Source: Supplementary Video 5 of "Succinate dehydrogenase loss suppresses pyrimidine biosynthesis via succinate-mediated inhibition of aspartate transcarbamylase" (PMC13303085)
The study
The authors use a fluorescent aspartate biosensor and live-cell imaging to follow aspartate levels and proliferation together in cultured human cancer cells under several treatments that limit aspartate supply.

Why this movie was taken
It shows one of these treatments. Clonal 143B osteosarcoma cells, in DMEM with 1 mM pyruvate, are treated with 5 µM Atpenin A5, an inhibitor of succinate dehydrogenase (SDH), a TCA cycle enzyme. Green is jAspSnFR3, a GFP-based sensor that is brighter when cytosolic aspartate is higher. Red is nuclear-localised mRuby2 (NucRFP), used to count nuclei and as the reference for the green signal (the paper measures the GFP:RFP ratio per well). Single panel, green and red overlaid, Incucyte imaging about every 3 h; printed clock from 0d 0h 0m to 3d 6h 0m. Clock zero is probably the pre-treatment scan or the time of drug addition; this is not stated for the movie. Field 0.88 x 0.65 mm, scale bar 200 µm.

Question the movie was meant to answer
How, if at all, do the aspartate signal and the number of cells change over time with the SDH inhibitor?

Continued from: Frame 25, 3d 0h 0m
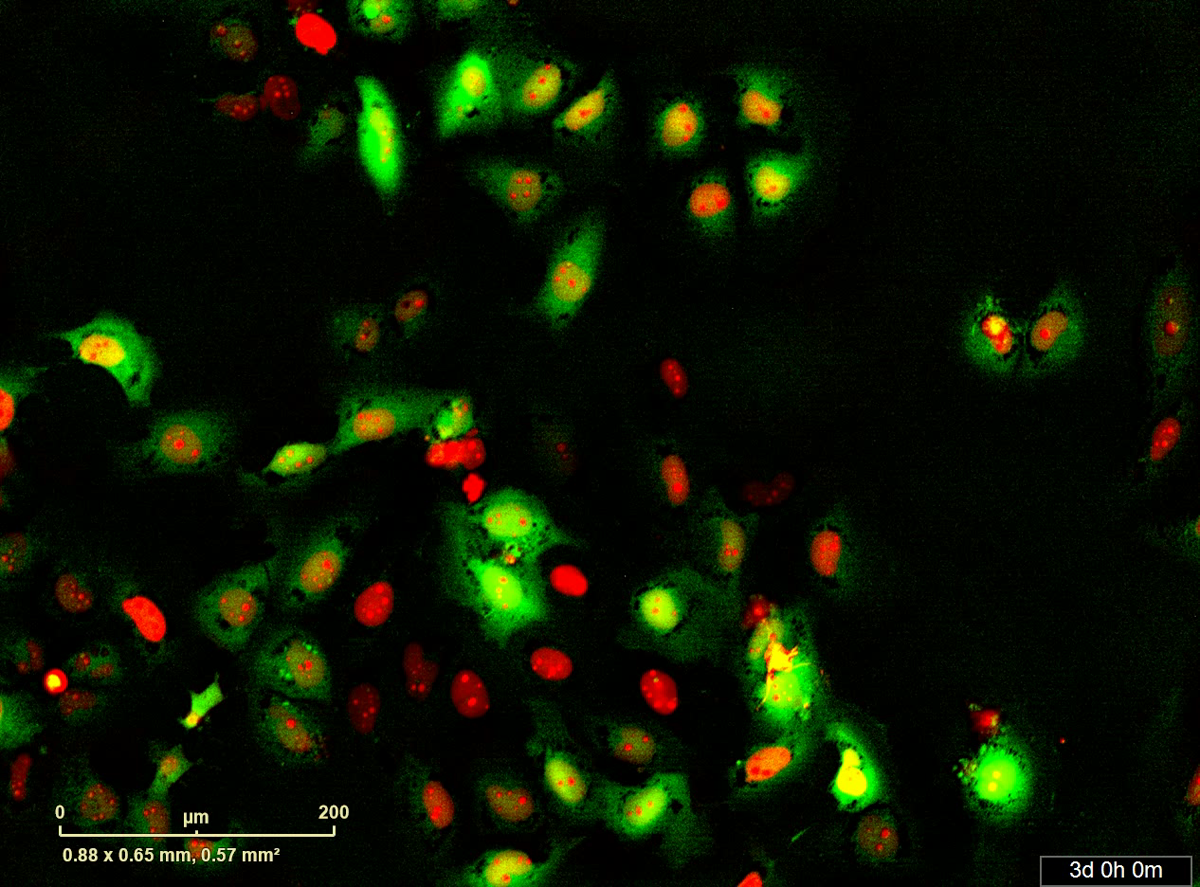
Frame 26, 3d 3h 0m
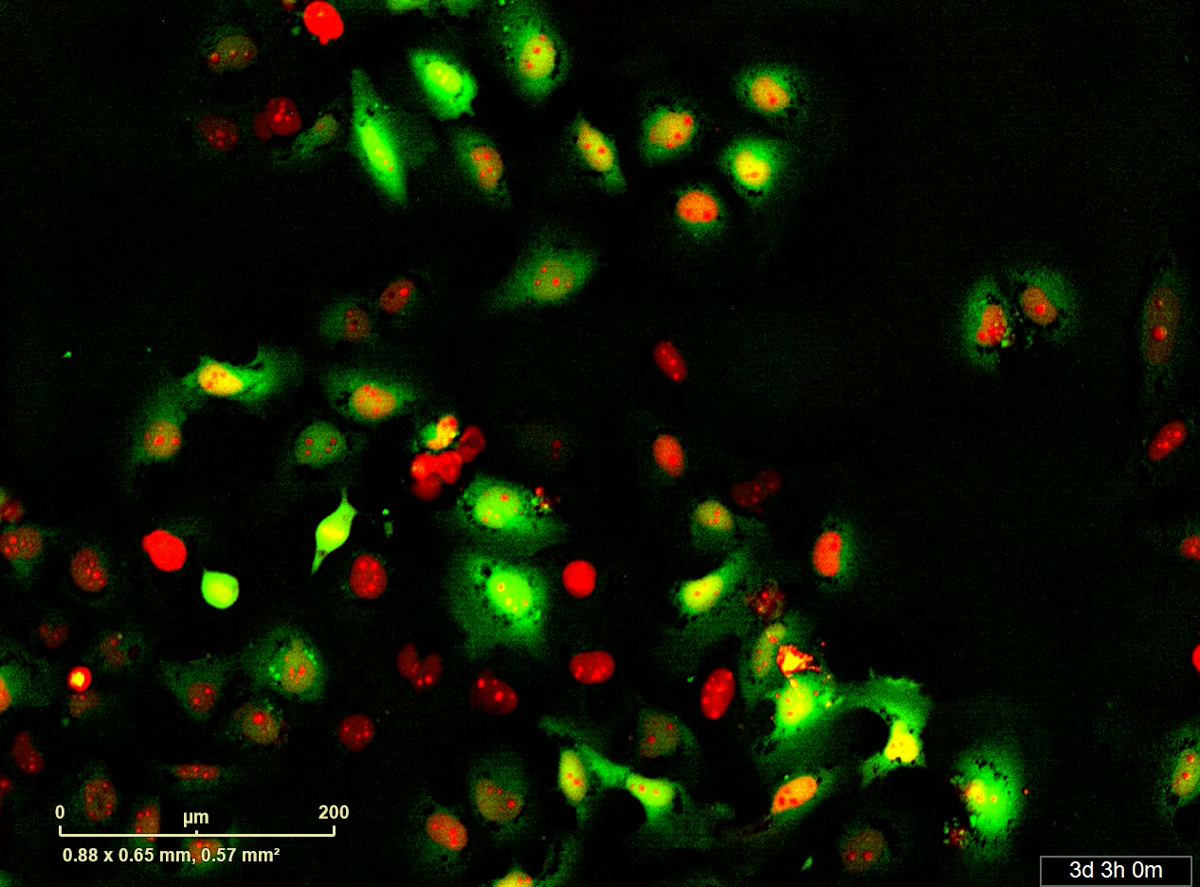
Cells that regained aspartate signal stay motile, but this interval looks like another quiet one for division, with no clear completed split in the upper field or colony and nuclei still near 70 to 75. jAspSnFR3 remains strong in spread cells near the top and in the central colony pair, which separates, supporting a sustained aspartate pool in the inhibitor. Beside the collapsed sister, a bright cell throws out broad protrusions, and the lower-right cell flattens away from the debris, so both are alive.

At the lower left, two spread cells appear to contract into an intense ball and a spindle, which could be mitotic entry or death; rounding alone could raise their signal. The two small intense bodies there are gone and dim spread cells lie near their places, so they probably respread, perhaps as daughters of the cell that had contracted.

The bunched NucRFP-bright clump now shows several rounded bodies, consistent with crowded nuclei or fragmentation. The dim body above the collapsed sister breaks into beads, but it is probably the remains of the earlier apoptotic cluster, so it does not show a new death.

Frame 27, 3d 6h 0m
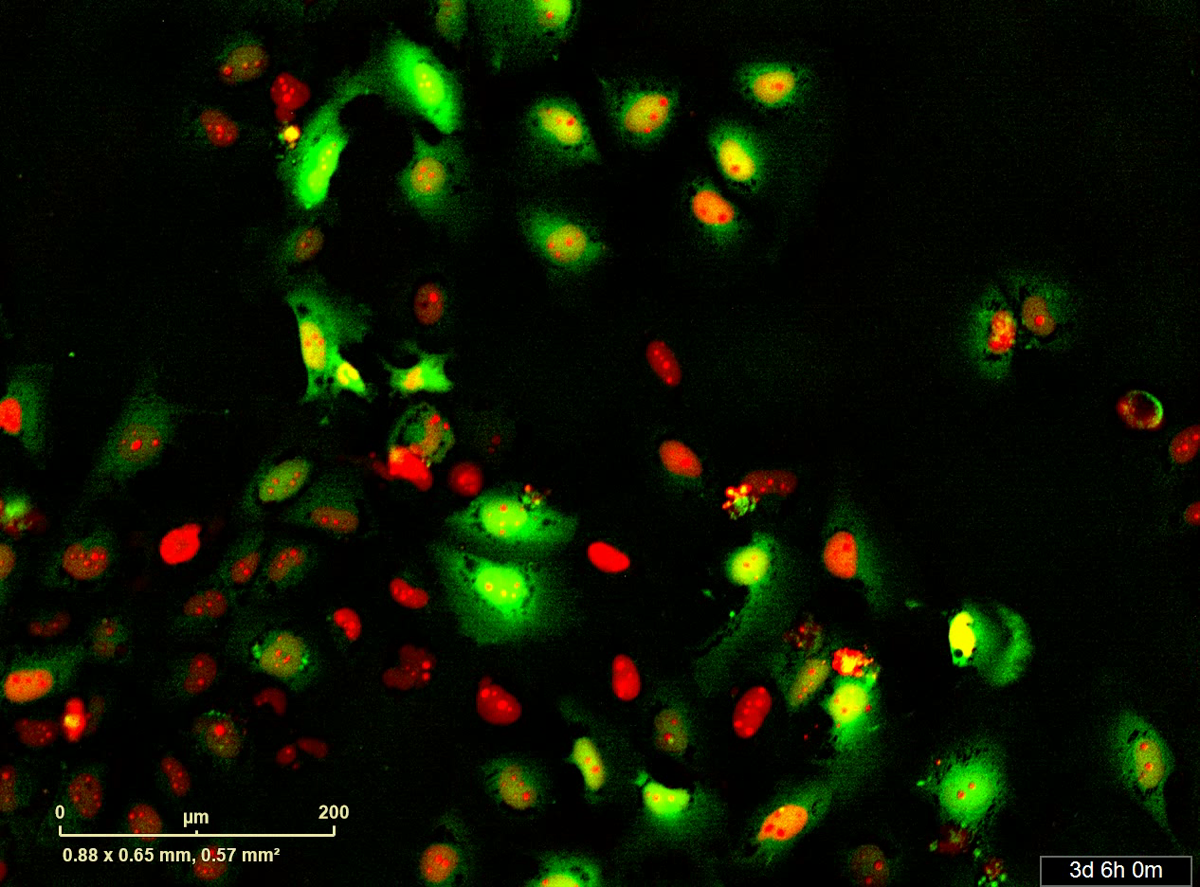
The culture ends this movie proliferating slowly in Atpenin A5: visible nuclei number roughly 75 to 80, about twice the starting count. Near the central colony, a spread cell is apparently replaced by two small, jAspSnFR3-bright cells on either side of its position, probably daughters. The intense lower-left ball and spindle are gone without obvious debris, and extra smooth nuclei lie nearby, favouring mitosis over death, although cells there are hard to track.

Spread, motile cells near the top keep strong sensor signal, and the field's sensor-to-NucRFP signal stays near its starting value. Collapse, stall, recovery and renewed division fit aspartate limiting growth at first. Slow growth once the signal is back suggests that something else, including the continuing deaths, now limits numbers, and that low demand may help keep the pool full. Pyruvate carboxylation or reductive glutamine use may resupply it; this movie does not test either route or causation.

Losses continue. One of the two daughters born beside the apoptotic cluster at 2d 15h is gone, and bright fragments lie near its place against the lobed dim nucleus, so it probably died. A faint, elongated cell at the right edge probably shrinks into a hollow, condensed body. The cell that had thrown out protrusions contracts around a dense nucleus, its fate open. The bunched clump partly separates into a smooth nucleus and a smear beside a vacuolated cell, suggesting both crowding and damage.

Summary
143B cells import aspartate poorly and normally make it from oxaloacetate, which the TCA cycle supplies partly through SDH. Atpenin A5 blocks that step. jAspSnFR3 signal fell by 3 h and was near background in most cells by 6 to 9 h, while NucRFP stayed strong. Across the field, sensor relative to NucRFP dropped to about a fifth of its start by 15 h. Cells kept dividing at first, and nuclei rose from about 40 to 50 by 12 h. Division then largely stalled from 12 to 24 h, probably as aspartate-derived nucleotides ran short. From about 1d 3h to 1d 6h the signal rose, first patchily, broadening by 1d 18h as divisions resumed. By 2d 3h it was close to its starting value, where it stayed. A burst of division around 2d 3h to 2d 9h took nuclei to about 65 to 70. Slower growth with continuing deaths ended at about 75 to 80 at 3d 6h.

The recovery could reflect new supply, lower consumption, a weakening inhibitor or several of these; the movie shows neither fluxes nor SDH activity. In earlier work on SDH-impaired 143B cells, pyruvate carboxylation and reductive glutamine use supplied aspartate mainly when complex I was also inhibited (PMC10027318).

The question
With the SDH inhibitor, cytosolic aspartate appears to drop sharply within hours and then recover to near its starting signal within about two days. Cell number rises slightly, plateaus near 50 until about 2d, then climbs to roughly twice the start. The 0d 0h to 0d 12h frames show the collapse, 1d 0h the stall, 1d 12h to 2d 3h the recovery, and 2d 3h to 3d 6h renewed growth. That growth is slow: numbers after 2d double in about 50 h, whereas cells in a companion movie of unrestrained growth double in about 15 h. Restored aspartate signal therefore does not bring back rapid net growth.

The movie answers the question clearly for the order of events but less so for their size. The ratio here comes from one compressed display image rather than raw well data, some bright cells are clipped, and rounding, flattening and sensor expression alter brightness. One small field, cells crossing its edges and no matched control limit the counts and prevent causal claims.

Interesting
1. Divisions appeared clustered, with a burst at 2d 3h to 2d 9h and fewer afterwards, although mitosis did not stop: one cell was in apparent anaphase at 2d 12h. Aspartate shortage may hold cells at a shared cell-cycle stage and release them together. Low to moderate confidence, given few cells. Test with a FUCCI reporter, EdU labelling and aspartate rescue.

2. Median nuclear area about doubled between 0d 12h and 1d 15h, with NucRFP brightness steady, then fell by about a quarter during the division burst. Nuclei did not enlarge this way in the paper's four other movies, so flattening after plating is unlikely to be the whole cause. This suggests growth or DNA replication without division. Moderate to high confidence in the enlargement, low to moderate in the cause. Test with DNA content and cell volume.

3. Aspartate signal and growth came apart: near-starting signal coexisted with slow growth, so deaths, another effect of SDH loss or reduced use of aspartate probably matters. Moderate confidence. Test with isotope tracing, SDH activity at 2 to 3 days, drug replenishment and aspartate addition before and after the recovery.

4. Fates differed within a clone: some cells regained signal and divided and others died. Sisters diverged after the divisions at 1d 6h and 2d 9h and probably that at 2d 15h, one dying each time. Nearly sensor-free cells also divided. Variable bypass capacity or inherited damage could explain the fates, and low sensor expression the dim dividers. Moderate confidence in the differences, low in the cause. Test by tracking single-cell ratios and lineages with a caspase reporter and an aspartate-insensitive control sensor.

